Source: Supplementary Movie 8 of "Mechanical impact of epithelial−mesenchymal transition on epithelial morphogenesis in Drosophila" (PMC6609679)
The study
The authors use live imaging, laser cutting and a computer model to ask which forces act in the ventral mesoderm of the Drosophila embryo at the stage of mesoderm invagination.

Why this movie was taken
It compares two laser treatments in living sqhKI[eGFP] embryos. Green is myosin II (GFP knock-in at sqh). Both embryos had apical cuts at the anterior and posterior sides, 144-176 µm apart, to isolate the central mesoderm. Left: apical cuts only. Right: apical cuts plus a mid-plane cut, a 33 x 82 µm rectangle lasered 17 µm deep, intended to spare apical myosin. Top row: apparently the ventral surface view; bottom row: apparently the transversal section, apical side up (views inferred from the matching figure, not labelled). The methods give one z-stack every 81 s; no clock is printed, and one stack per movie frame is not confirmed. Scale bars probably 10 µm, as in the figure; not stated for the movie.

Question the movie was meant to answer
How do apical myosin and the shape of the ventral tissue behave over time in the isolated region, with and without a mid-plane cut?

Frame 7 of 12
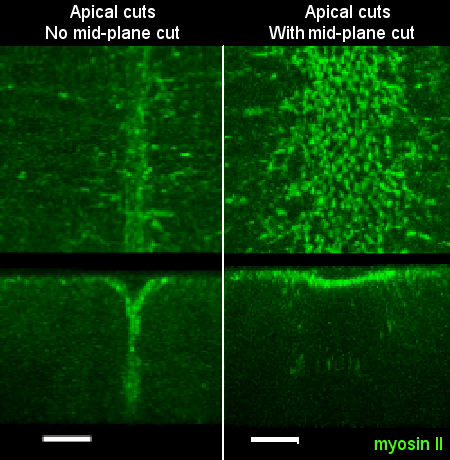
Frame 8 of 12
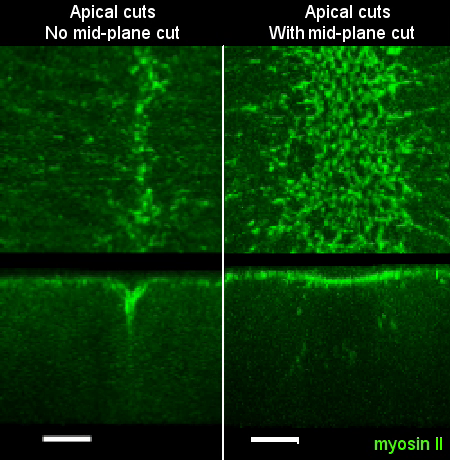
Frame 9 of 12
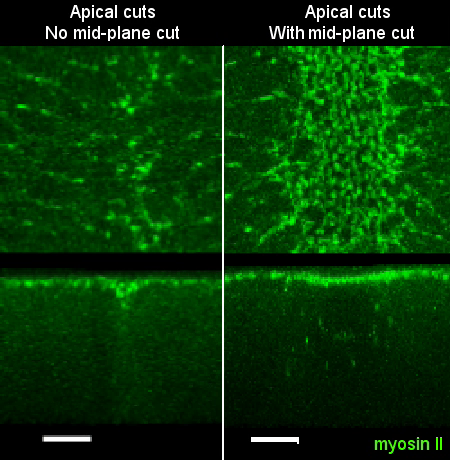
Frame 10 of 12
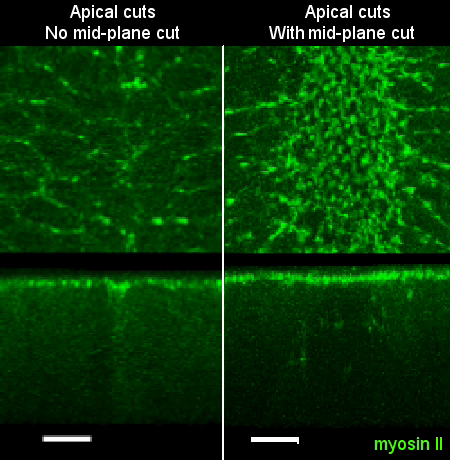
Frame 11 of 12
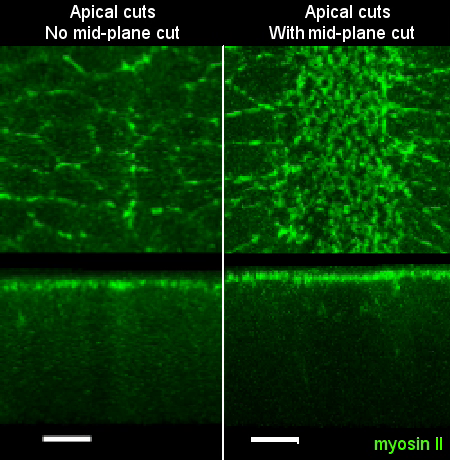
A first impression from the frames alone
A deep arch of myosin rises from the cut depth toward the apex while the sheet stays outside. Seen: upright myosin streaks appear in frame 7 about 18 µm below the surface if the bars are 10 µm. The upper limit of the deep signal then lies nearer the surface, at about 12 µm (frame 9), 10 µm (frame 10) and 6-7 µm (frames 11-12), fading as it rises. The first depth matches the stated 17 µm cut. The uncut embryo shows no such progression. Inference: this could be the new lower margin of severed cells moving up, through lateral cortex shortening or upward wound closure. If the stumps are shortening, the mesodermal shortening normally linked to folding may proceed here without it. The late specks are sparse, so they may not be one continuous structure.

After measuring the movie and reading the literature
Deep myosin rises toward surface after mid-depth cutting
In the one fly embryo shown with its belly cells lasered halfway down, a sparse central row of myosin spots rises from about 20 to about 7 micrometres below the surface while the sheet above stays unfolded; whether cut cells are shortening is untested.

The tests that would settle the cause cannot be run here: there is no membrane label, no second cut depth, no myosin inhibition and no second mid-plane-cut embryo. What follows is one event in one embryo.

During Drosophila gastrulation the ventral cells constrict their tops, lengthen, then shorten as the sheet folds inward. The source paper argues that top-to-base myosin cables help pull the sheet in, because lasering cells at mid-depth blocks folding once the region is isolated.

Beneath the unfolded sheet, a sparse row of upright myosin specks lies in the middle of the lasered zone. Its depth is 22-23 µm in frames 5-6, 19 in frame 7, 17 in frame 8, 10-13 in frame 9, 10 in frame 10 and 7 in frames 11-12, about 2 µm/min at 81 s per frame. Shuffling frame order rarely gives so good a track (p=0.002), and both halves of the centre rise separately (p=0.002 and 0.010). The surface hardly drifts and the sheet relaxes only about 1.5 µm.

Several measurements narrow the first reader's claim. The arch sides do not rise demonstrably (p=0.82 and 0.10), and restricting the track's end weakens the result to p=0.026. The signal starts below the nominal 17 µm cut, and a second tier stays near 19-20 µm in frames 9-10. The last frames rest on very few specks. Intact Movie 4 has many deep streaks, some of which approach the apex, though they do not rise comparably in surface coordinates.

Ablation was repeated before each stack and aimed at one plane, so a static laser mark should stay put. The likeliest explanation is that the row marks lower ends of apical cell portions retracting or shortening upward, at the time when the uncut neighbour folds. The main rival is lateral myosin moving apically in unsevered cells. Membranes appeared to recover rapidly after a line cut, and mesoderm cells also shorten on unfolding after Rho1 inhibition. Hence 'cannot tell'.

The paper's relevant figures, text passages and keyword-searched reviews do not describe the row. Literature searches found no mid-depth-cut counterpart. The authors' other mid-plane-cut stacks would be the first check.

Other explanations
1. Ordinary lateral myosin moving apically in cells that were not severed, about 35%. For: intact Movie 4 has abundant deep streaks, some approaching the apex; early Rho1 inhibition makes cells shorten as the tissue unfolds. Against: intact streaks fan up to the apex, here a gap separates sheet and row; 7 µm is shallow.

2. Chance order of unrelated specks, about 10%. For: few specks, one embryo, weaker p (0.026) with a restricted end. Against: both centre halves and five frame ranges or limits stay below 0.03.

3. Laser debris or aggregates carried by flow, about 10%. For: lasered zone only; some specks stay near the cut. Against: the sheet moves only 1.5 µm and the row 13-16 µm. Internal flow of cytoplasm or yolk is not excluded.

4. Drift, display scaling, bleaching: under 3%. Apex rows stable, signal normalised per depth and frame.

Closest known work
Nearest opened: PMC6609679 (source). Single myosin cables separate when cut, and repeated mid-plane cuts block folding (11/12). New here: only a minutes-long rise of a central deep row in its one Movie 8 mid-plane-cut embryo.

PMC8896829 (passages opened): mesoderm shortens for 6-8 min; early Rho1 inhibition makes the tissue unfold and cells shorten as lateral myosin is lost. Same: shortening separated from folding. Differs: no cut; here myosin persists.

PMC11586522 (passages opened): anillin knockdown cells open at the base still lengthen, shorten and fold. Differs: genetic, basal, folding succeeds.

PMC9187723 (passages opened): laser cuts of apical actomyosin; acellular embryos still furrow. No mid-depth cut found.

PMC6276876 (abstract opening only): basal myosin lost during furrowing.

PMC9497110, PMC12924074 (abstract openings only): actin or actomyosin rings close single-cell wounds.

John and Rauzi 2021 and He 2014 seen only as citations.

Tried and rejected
The rising-arch claim: the sides do not rise (left p=0.82, right p=0.10) and a wide window gave no clean rise, so only the central row is kept. A darker central zone under the apex (0.97 in f1 to 0.79 in f10-11) could be bleaching, nuclei or shadow; not used. Thresholding of the Movie 7 single-cable cut was too noisy for a retraction distance. Drift and sheet relaxation rejected as causes. My first null maximum (0.60 in six windows) was replaced by a fuller sliding scan. A first, slower version of that scan returned no output. One search for the He 2014 paper returned nothing relevant.

